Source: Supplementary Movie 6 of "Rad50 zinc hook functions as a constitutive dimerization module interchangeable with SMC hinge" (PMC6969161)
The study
The authors use high-speed atomic force microscopy (AFM) to film single Mre11/Rad50 complexes, which act in DNA repair, in liquid. A complex has two Mre11 and two Rad50 molecules. Each Rad50 has a head, which binds Mre11, and a coiled-coil arm about 50 nm long with a zinc hook at its tip. Heads and hooks are both sites where the two Rad50 molecules can join. In AFM images the heads with Mre11 appear as a large globular domain and the arms as thin strands.

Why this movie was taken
It is one of two movies of the wild-type human complex without Nbs1 and without ATP. The protein, purified from insect cells, was incubated on bare mica, to which it attaches partially, then imaged in buffer. There is no fluorescent label: the colour shows height, brighter being higher. Single panel, 200 ms per frame, clock from 0 to 19.2 s. Scale bar 25 nm.

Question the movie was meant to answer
What shape does a single complex have in solution, and do its arms, their tips and the globular domain change shape or position over time?

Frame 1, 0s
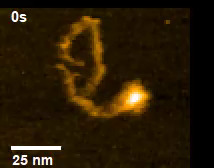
Mre11/Rad50 detects and processes DNA double-strand breaks: the Mre11 dimer supplies nuclease activity, while the Rad50 heads bind and hydrolyse ATP and the long coiled coils can help hold DNA ends together. In other work, ATP drives the Rad50 heads into tight engagement. None is present here, so any head contact probably depends on the Mre11 dimer, and the movements should be largely thermal, damped by partial attachment to mica. The movie asks which joint, heads or hooks, holds the two Rad50 molecules together and how freely the arms bend.

At the start, the complex appears to be a closed, bent ring. The heads and Mre11 form one compact globule with a single peak, giving no sign that the heads have separated, although the height scale is clipped at the top and could hide a shallow dip. The arms leave it close together or overlapping, bend sharply, then part into a loop and meet again at its far end. From the edge of the globule to that apex the path is roughly 65–70 nm along either arm, longer than the 50 nm expected but far short of two arms, so the apex is probably the joined zinc hooks; an arm crossing itself is not excluded. One arm seems interrupted with sideways spurs, most likely because this flexible segment moved between scan lines rather than because the coil is broken.

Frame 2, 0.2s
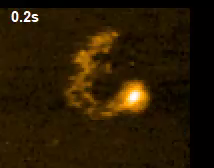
The Rad50 arms rearrange within a single 200 ms frame while the heads and Mre11 hold still, so the flexibility lies in the coiled coils. The globule keeps one peak and moves by about a nanometre at most, which suggests that it is the firmer attachment to mica and that the heads remain together. The open loop seen before is lost: most of the arm length now forms one thick, ragged strand, with only a small gap near the bend, and its far end has swung roughly 15 nm.

Probably the two coils have come to lie side by side or crossed. Alternatively, one has lifted off the mica and moves too fast to be traced; the isolated patch inside the curve could be a piece of it. No second free tip is visible, so nothing shows that the hooks have opened, but their joining can't be confirmed. With no ATP present, thermal motion, perhaps aided by the scanning tip, is the likely driver.

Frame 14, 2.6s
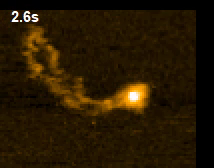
The two Rad50 arms keep parting and coming back together while staying joined at both ends, so the complex behaves as a flexible closed loop. The loop lost at 0.2 s is back by 0.4 s, so that change was transient. At 1 s the arms pinch together midway, leaving a small ring at the far end, then they spread wide, blur at 1.8 s and form a loop again. The far apex usually reappears closed, which strengthens the case for joined hooks, although gaps in the inner arm mean the loop cannot be traced continuously every time.

The coils also part right beside the heads: at 1.2 and 1.6 s the stem runs as two strands 5–7 nm apart, which pair again by 1.8 s. The single stem is therefore two coils in reversible contact. The heads and Mre11 keep one peak throughout, so this parting needs no visible head separation.

Until 2.4 s the apex stays near its place; by 2.6 s the bend has opened and the apex has swung outward by about 25 nm within one frame, so the ring becomes a long, narrow loop. Probably a weak contact with mica let go and thermal motion moved the arms as a joined pair; a push from the tip is also possible.

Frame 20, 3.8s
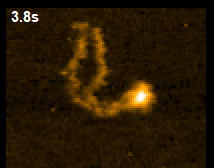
The joined Rad50 arms swing still farther out and then fold back at the bend, showing that the outward swing was reversible and that the coiled coils can flex as a pair near the heads. At 2.8 s the far loop breaks into fragments and reaches its most outward position yet, more than 10 nm beyond that of 2.6 s. At 3 s the arms lie close together or cross along their middle, then by 3.2 s the bend has tightened again and the apex has moved back by about 25 nm in one frame, while the heads and Mre11 remain one peak.

At 3.4 s the arms spread into a wide loop with a closed apex, so the hooks probably stayed joined through the swing. At 3.4 and 3.6 s the coils also separate close to the heads, down to the globule, then pair there again. Contact between the coils therefore seems weak and short-lived all along the arms, with thermal motion and changing mica contacts the likely causes.

By 3.8 s both arms are clear, but a gap of a few nanometres separates their tips. The hooks may have just parted, or the apex may have moved between scan lines; the tips remain too close to tell.

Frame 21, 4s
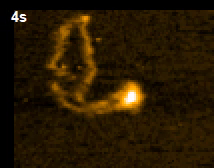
The two Rad50 arms again meet at their far ends, so the 3.8 s gap probably reflected movement of the apex during scanning, or at most a parting that lasted one or two frames. The inner and outer arms now run into a continuous apex topped by a small raised spot, which is where the joined zinc hooks would be expected. Height alone can't identify the hooks or exclude simple overlap of the tips.

The break has moved to the outer arm, which loses its trace for a few nanometres about midway, with scattered pieces lying inside the loop. Its two sides remain in place, so this segment is probably loosely held and fluctuating above the mica rather than cut; local loosening of the coil is also possible. The inner arm keeps its kink.

The heads and Mre11 remain one peak. The shift shared by globule and arms accompanies a shift of the scan field, so it isn't evidence of the complex moving.

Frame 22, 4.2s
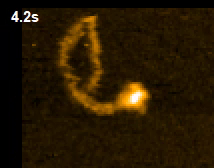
The outer Rad50 arm is almost whole again one frame after its trace broke, which supports the view that this coiled coil was moving over the mica rather than cut or lastingly unfolded. It now runs in a smooth curve from the stem to the apex where the arms meet. Only a faint stretch and a short inward spur mark the former gap, so this segment probably remains loosely held.

The arms still meet at the apex, as expected if the zinc hooks are joined, but the raised spot there has gone. That height was therefore transient and gives little help in identifying the hooks. The inner arm keeps its kink and fades where it rejoins its partner, and the coils between there and the globule now look like one strand, probably lying closer together.

The heads and Mre11 keep one peak. Their outline is more angular, perhaps from a slight reorientation, but a one-frame change this small could be scan noise.

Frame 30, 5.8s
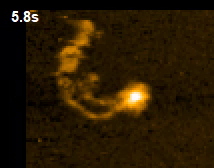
The two Rad50 arms have again separated beside the heads and now come together farther out, so the contact between the coiled coils is not fixed at one place. Until 5.6 s the complex repeated its earlier behaviour: the arms pinched together midway at 4.8 s, reopened into a wide loop by 5.2 s, and touched or crossed nearer the apex at 5.6 s. Through this stretch the stem stayed paired. By 5.8 s it has split near the globule into two thin strands roughly 7 nm apart, while the outer half has become one thick, patchy strand. Unlike the earlier stem openings, where the outer arms were also apart, this one comes with the outer arms bundled.

The heads and Mre11 keep a single peak, so the coils again part here without visible head separation. The inner arm fades near the bend, leaving a detached spot, probably because it is moving above the mica. The hooks were probably joined through the earlier loops, but the thick strand now hides whether they still are. Thermal motion and shifting mica contacts remain the likely drivers.

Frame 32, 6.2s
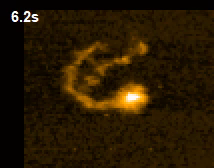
The tips of the two Rad50 arms now appear apart, but the hooks may still be joined through a stretch of the outer arm that is moving too fast to trace. By 6 s the thick outer strand has resolved into two arms whose ends no longer visibly meet. By 6.2 s the ends lie very roughly 15 nm apart, much wider than the gap at 3.8 s, with the inner arm swung back over the globule.

The inner arm traces about its full length, some 60 nm from the globule with gaps, to a knob. The outer arm ends some 10 nm short of the path it followed in the clear loops, so the missing stretch could span much of the gap. Faint specks lie between the ends but do not form a line. A brief opening therefore stays possible, but isolated zinc hooks bind each other extremely tightly (PMC5093744), so fading of a loosely held outer arm is at least as likely. A faint link midway suggests that the arms may touch or cross there.

Near the heads the coils have paired again into one stem within a frame, so contact there and the state of the tips change separately. The globule keeps a single peak. Without ATP, thermal motion probably drives these changes, though scanning force could contribute.

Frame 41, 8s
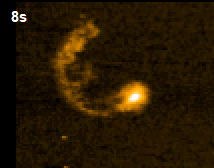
The two Rad50 arms come back together and swing outward as a pair, so the apparent parting of their tips was brief. Their tips still look parted at 6.8 s, when the outer arm has faded to a stub, but at 7 s both arms again reach the same far end, and by 7.2 s they run as one strand to a common end near the globule. Return to exactly the end held by the inner arm suggests that an untraced stretch had bridged the gap all along; hooks that opened and rejoined are not excluded, since the shared heads and Mre11 keep free tips close.

At 7.4 s the coils split beside the heads into two strands 5–6 nm apart, and they stay largely apart there. Between 7.4 and 7.6 s the arms' common end swings about 20 nm outward within one frame, probably as mica contacts release and thermal motion or the tip moves it. At 7.6 s a thin spur nearly 20 nm long also juts inward from the bend, probably slack in the inner arm or a free end. By 8 s the arms form a smooth curve: paired and thick distally, with a faint loop midway. These contacts keep shifting while the globule retains one peak, so the head–Mre11 joint still looks the steadier one.

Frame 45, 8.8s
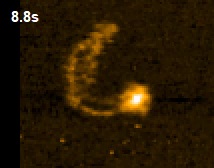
The two Rad50 arms open into a long, narrow loop again while their far ends stay together, so the coiled coils keep parting between two joints: the head–Mre11 globule and, probably, the joined zinc hooks. At 8.2 s a thin spur roughly 20 nm long juts inward from midway along the arms, where the faint loop lay at 8 s, and it is gone by 8.4 s. It resembles the spur of 7.6 s. Both could be slack in the inner arm pushed out as a narrow fold, or a free arm end showing briefly, so hook opening remains possible there.

A small ring then appears near the far end at 8.4 and 8.6 s, with the coils paired below it. By 8.8 s they have separated along the middle by up to about 10 nm, though the inner arm fades before the bend, so closure is not fully traced.

Beside the heads the arms also run as two strands in most of these frames, yet the globule keeps one peak. This strengthens the earlier view that the coils can part there without visible head separation.

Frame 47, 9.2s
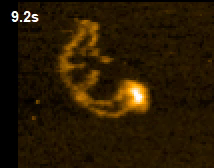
The inner Rad50 arm now bows away from its partner between two points where the arms still meet, so one coiled coil can bend locally while the complex stays closed. Between 8.8 and 9 s the widest separation grows from roughly 8 to 15 nm or more. By 9.2 s a stub leaving the bend, a detached piece farther in and a strand from the apex outline this bulge. The same bulge appears at 9 s, favouring slack in the arm, as suggested for the 8.2 s spur. The gaps probably mark stretches moving above the mica.

The outer arm already spans about the expected arm length to the apex, so the strand turning back there is more likely its partner, joined at the hooks, than the same arm folded. A free inner end at the stub remains possible.

Beside the heads the coils are clearly two strands. The globule's peak is elongated but undivided, which could reflect head reorientation without showing separation.

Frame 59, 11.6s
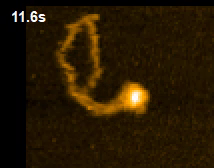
The inner Rad50 arm proves to be one continuous coiled coil bowed away from its partner, so the stub at 9.2 s was probably part of that slack arm rather than a free end. After both arms blur at 9.6 s, the inner arm by 10 s runs from the stem through a kink to the shared apex, while the outer arm now breaks into fragments. Mobility has thus switched between arms, as expected if their mica contacts come and go.

At 10.8 s the loop is closed with a small knob at its apex, perhaps crossed or joined tips. By 11.2 s the coils collapse into one thick strand with the apex in pieces, yet by 11.6 s the wide loop is back, with the kink in nearly the same place. This suggests a preferred bending point in the coil or a recurring mica contact. The hooks were probably joined throughout, although 11.2 s can't confirm it.

Beside the heads the coils have paired again, and the globule keeps one compact peak.

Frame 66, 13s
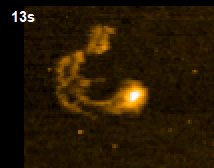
The two Rad50 arms give up their wide loop and come together at several points, showing that the coiled coils can touch or cross almost anywhere along their length. Until 12.4 s the loop persists, while the outer arm frays and breaks in the trace, probably because it is loosely held. The inner arm's kink lasts to 12 s but has straightened by 12.4 s, just before that arm swings across to its partner within one frame. This favours a mica contact letting go, although a hinge in the coil remains possible.

By 12.8 s the coils have parted beside the heads, and by 13 s they meet midway, enclose a small ring, then rejoin toward a compact end. Height cannot tell crossing from simple contact. The spurs at 12.6 and 13 s are probably slack, moving arm, but a free end isn't excluded, so hook joining is likely rather than proven.

The globule extends toward the parting coils yet keeps one peak, so the heads still show no separation.

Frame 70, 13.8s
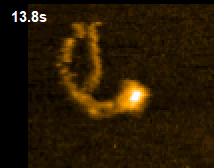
The two Rad50 arms disengage along their outer half and pair again beside the heads, so the zone of contact between the coiled coils moves toward the globule. At 13.2 s they still meet at several points; by 13.4 s the outer part spreads into a loop while the middle becomes a thick, untraceable patch, probably mobile coil changing position during the scan. After another tangled frame at 13.6 s, both arms settle within 200 ms into a long loop more than 10 nm wide. The inner arm is now smooth, without its earlier kink, which weakens the idea of a fixed hinge there. The spur of 13 s has gone, as expected for slack arm.

At the far end, the arms nearly touch or cross, then splay into two short ends. The zinc hooks may have opened, but the abrupt upper edge could equally be a joined apex that moved between scan lines. The heads and Mre11 keep one peak, and their extension toward the stem has shortened as the coils paired.

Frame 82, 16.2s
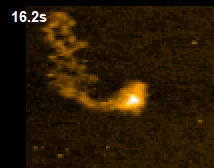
The two Rad50 arms pass through their most disordered stretch so far and swing outward together, while the heads and Mre11 still hold the complex. At 14 s the arms already meet again at their far ends, so the splayed ends at 13.8 s marked at most a brief hook opening. By 14.2 s the inner arm's kink is back near its earlier place, having been absent at 13.8 s, so this bend comes and goes at one site: a flexible point in the coil or a recurring mica contact. The coils then part beside the heads, clearly by 14.6 s, while their outer halves become a shifting tangle.

At 15.8 s a curved piece of arm lies roughly 20 nm from the outer arm, with only faint traces between. The hooks may have opened, or a joined apex may have lifted off the mica. By 16.2 s the arms form one ragged chain, ending in a small closed ring roughly 25 nm from where their end lay at 15.4 s. Its jagged midsection probably reflects coil moving during the scan, perhaps after mica contacts released.

The stem is again one strand. From 15.6 s the globule changes shape: the main peak becomes smaller and off-centre, with a lower lobe beside it, on a side from which no arm leaves. The heads or Mre11 have probably reoriented or shifted against each other; one main peak remains, so head separation is not shown.

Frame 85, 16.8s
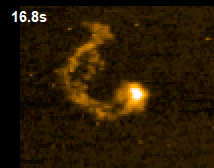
The two Rad50 arms swing back toward the globule, so the outward reach of 16.2 s was another reversible excursion, probably driven by thermal motion as mica contacts change. By 16.4 s the single stem has split into two strands very roughly 8 nm apart, while the outer arms stay ragged. By 16.6 s they enclose a small gap, then join toward a curled end. Within the next frame that end moves more than 25 nm inward and the outer arm settles into a smooth curve.

At 16.8 s fragments inside the curve probably belong to the inner arm, bowed and moving above the mica. The thick end suggests the tips are together, but it can't show whether the hooks are joined.

At 16.6 s the heads and Mre11 regain a broad, high peak as the lobe seen until 16.4 s subsides, so that change of shape was reversible within a second and is not simple progressive wear of the tip. A low shoulder remains on the side where the arms leave. The globule has probably reoriented or rearranged slightly and returned; nothing here establishes head separation.

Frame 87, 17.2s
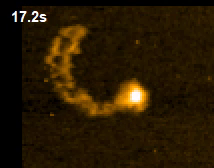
The two Rad50 arms settle from a mobile tangle into a long, narrow loop, so the inner arm's fragments at 16.8 s were probably a loosely held coil moving above the mica. At 17 s that arm is still scattered near the far end, while the middle is a thick patch in which the coils can't be separated. Within the next 200 ms both arms become traceable side by side, roughly 6–9 nm apart, with several faint bridges where they probably touch or cross; motion between scan lines could also produce some of these. They meet in a blunt cap, as expected if the zinc hooks are joined, although overlapping tips would look similar.

Beside the heads the coils have paired into one stem. As they did so, the low shoulder on the arm side of the globule merged into a taper toward that stem, so this shoulder may have been the root of a parted arm rather than rearranged heads. The heads and Mre11 keep one tall, compact peak at 17.2 s, much as they did before 15.6 s.

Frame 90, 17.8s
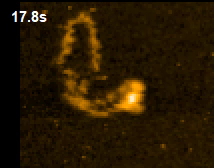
The two Rad50 arms spring from a bundled state into a wide loop while their far ends stay joined, so the coiled-coil contacts break more readily than the probable hook joint. The narrow loop collapses into a thick patch by 17.4 s, and at 17.6 s the outer halves still lie together while the middle frays. Within the next 200 ms they separate to very roughly 15 nm, under a narrow, continuous apex. The outer arm already spans about one arm length, so the returning strand is probably its partner, joined at the hooks. Both arms break at about the same level, suggesting that the loop shifted during the scan, though a free inner end isn't excluded.

Beside the heads the coils part again from 17.6 s, and the globule broadens where the inner strand leaves, as expected for an arm root. A separate change is harder to explain that way: from 17.4 s the lobed shape of 15.6–16.4 s returns, with a lower lobe beside the main peak on a side from which no arm leaves. By 17.8 s the main peak is also lower and smaller, although the arms keep their height. The heads or Mre11 have probably reoriented or shifted slightly; one main peak still dominates.

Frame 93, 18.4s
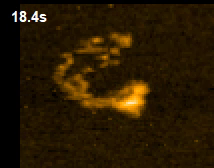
The two Rad50 arms zip together along their outer half and then reverse the pattern, pairing beside the heads and loosening farther out, so contact between the coiled coils again shifts along the arms. By 18 s the wide loop has closed into a thick strand, while nearer the heads the coils run roughly 6 nm apart. The inner arm is traceable there up to the contact zone, so its break at 17.8 s was probably motion rather than a free end.

At 18 s the far end shows two short tips, which merge into a ragged mass by 18.2 s; a brief hook opening or a moving apex would both fit. By 18.4 s that end has swung roughly 15 nm back over the globule, and the fragmented arms suggest fast movement above the mica.

The globule keeps one main peak, but its shoulder persists as the stem pairs, so an arm root alone may not explain it; reoriented heads or Mre11 could contribute.

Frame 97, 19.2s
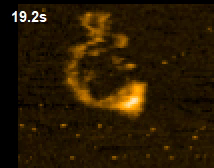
The two Rad50 arms open again into a long loop, then partly swing outward, so the coiled coils remain mobile to the end of the movie. By 18.6 s both arms can be followed from the bend: the outer one reaches the far end through faint pieces, and a gap of a few nanometres separates the inner one from it. After blurring at 18.8 s they form a broken loop at 19 s, so the hooks may be joined across an untraced stretch or briefly open.

At 19.2 s the outer strand ends in a small ring or fork roughly 25 nm from the far end of the previous frame, while patches remain closer to that earlier end. Either the joined apex moved during the scan and appears in two places, or the hooks opened and one arm swung away.

The globule's shoulder persists even when the stem pairs, favouring some head or Mre11 reorientation over an arm root alone, but its main peak never visibly divides. Overall, the head–Mre11 joint looks steady, the coils touch and part reversibly, and the hooks are usually, though not provably always, joined.

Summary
Two Rad50 molecules form a flexible loop, held at one end by the heads and Mre11 and, probably, at the other by joined zinc hooks. The complex begins as a bent ring (0 s). The arms then repeatedly bundle, touch or cross and reopen, often within one 200 ms frame. Clear loops return at 0.8, 4.2, 11.6 and 17.8 s, so contacts between the coils are weak and reversible. The coils also part beside the heads, by 5–8 nm, in roughly a third of frames (first clearly at 1.2 s; also 5.8, 7.4, 9.2, 18 s) and pair again. The outer arms swing as a pair by roughly 20–25 nm, often in one frame (2.6, 7.6, 16.2 s), and fold back. Their tips look separated at 6.2–6.8 s and ambiguously at 13.8 and 19.2 s, but untraced, moving coil could bridge these gaps. The globule keeps one main peak, though its shape changes from 15.6 s, reverts at 16.6–17.2 s and changes again from 17.4 s. Without ATP, thermal motion and changing mica contacts are the likely drivers; the scanning tip may contribute.

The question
The movie answers partly. A single wild-type complex on mica is most often a bent, flexible ring, clearest at 0, 4.2, 11.6 and 17.8 s. The arms clearly change shape and position: compare the paired stem at 4.2 s with the two strands at 9.2 s, and the outward reach at 16.2 s. The tips move with the arms and usually stay together, consistent with joined hooks. In the study's movie of a hook-deficient mutant the two arms instead point apart and move independently, while the other wild-type movie again shows mostly a ring; isolated zinc hooks also bind extremely tightly (PMC5093744). Brief openings at 6.2–6.8 and 19.2 s are therefore unlikely but not excluded. The globule changes outline without visible head separation, although clipping of the height scale hides fine detail at its top in most frames. The frames seem to be aligned on the globule, so its steady position over the whole movie says little about how firmly it is attached. Partial attachment to mica may restrain the complex, so behaviour free in solution remains untested.

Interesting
First, the stretch next to the heads usually keeps a similar curved path while the outer arms move widely (0, 9.2, 16.2 s), even though its two coils part and pair. The proximal coil may be stiffer or simply better attached. Wide outer loops tend to come with a paired stem, as if contact slides along the arms, but this tendency is weak in one molecule. Imaging many molecules on surfaces of different charge would help.

Second, the inner arm kinks at a similar place at 0, 4.2 and 11.6 s, is smooth at 13.8 s and kinks there again at 14.2 s. This could be a flexible break in the coil or a recurring mica contact. Confidence in a hinge is low; mapping curvature against arm length across molecules, then mutating the candidate segment, would test it.

Third, the globule gains a lower lobe at 15.6–16.4 s, loses it, and regains it from 17.4 s, also with a paired stem (18.4, 19.2 s). Heads or Mre11 may reorient without separating. In cryo-EM of the human complex under other conditions, the Mre11 dimer can detach from one Rad50 head (PMC12446458), which is one candidate. Confidence is moderate for a shape change, low for its meaning; the reversal argues against progressive tip wear, but a brief tip change remains possible. Longer movies with fresh tips, with and without ATP, and simulated AFM images of candidate structures could distinguish these.

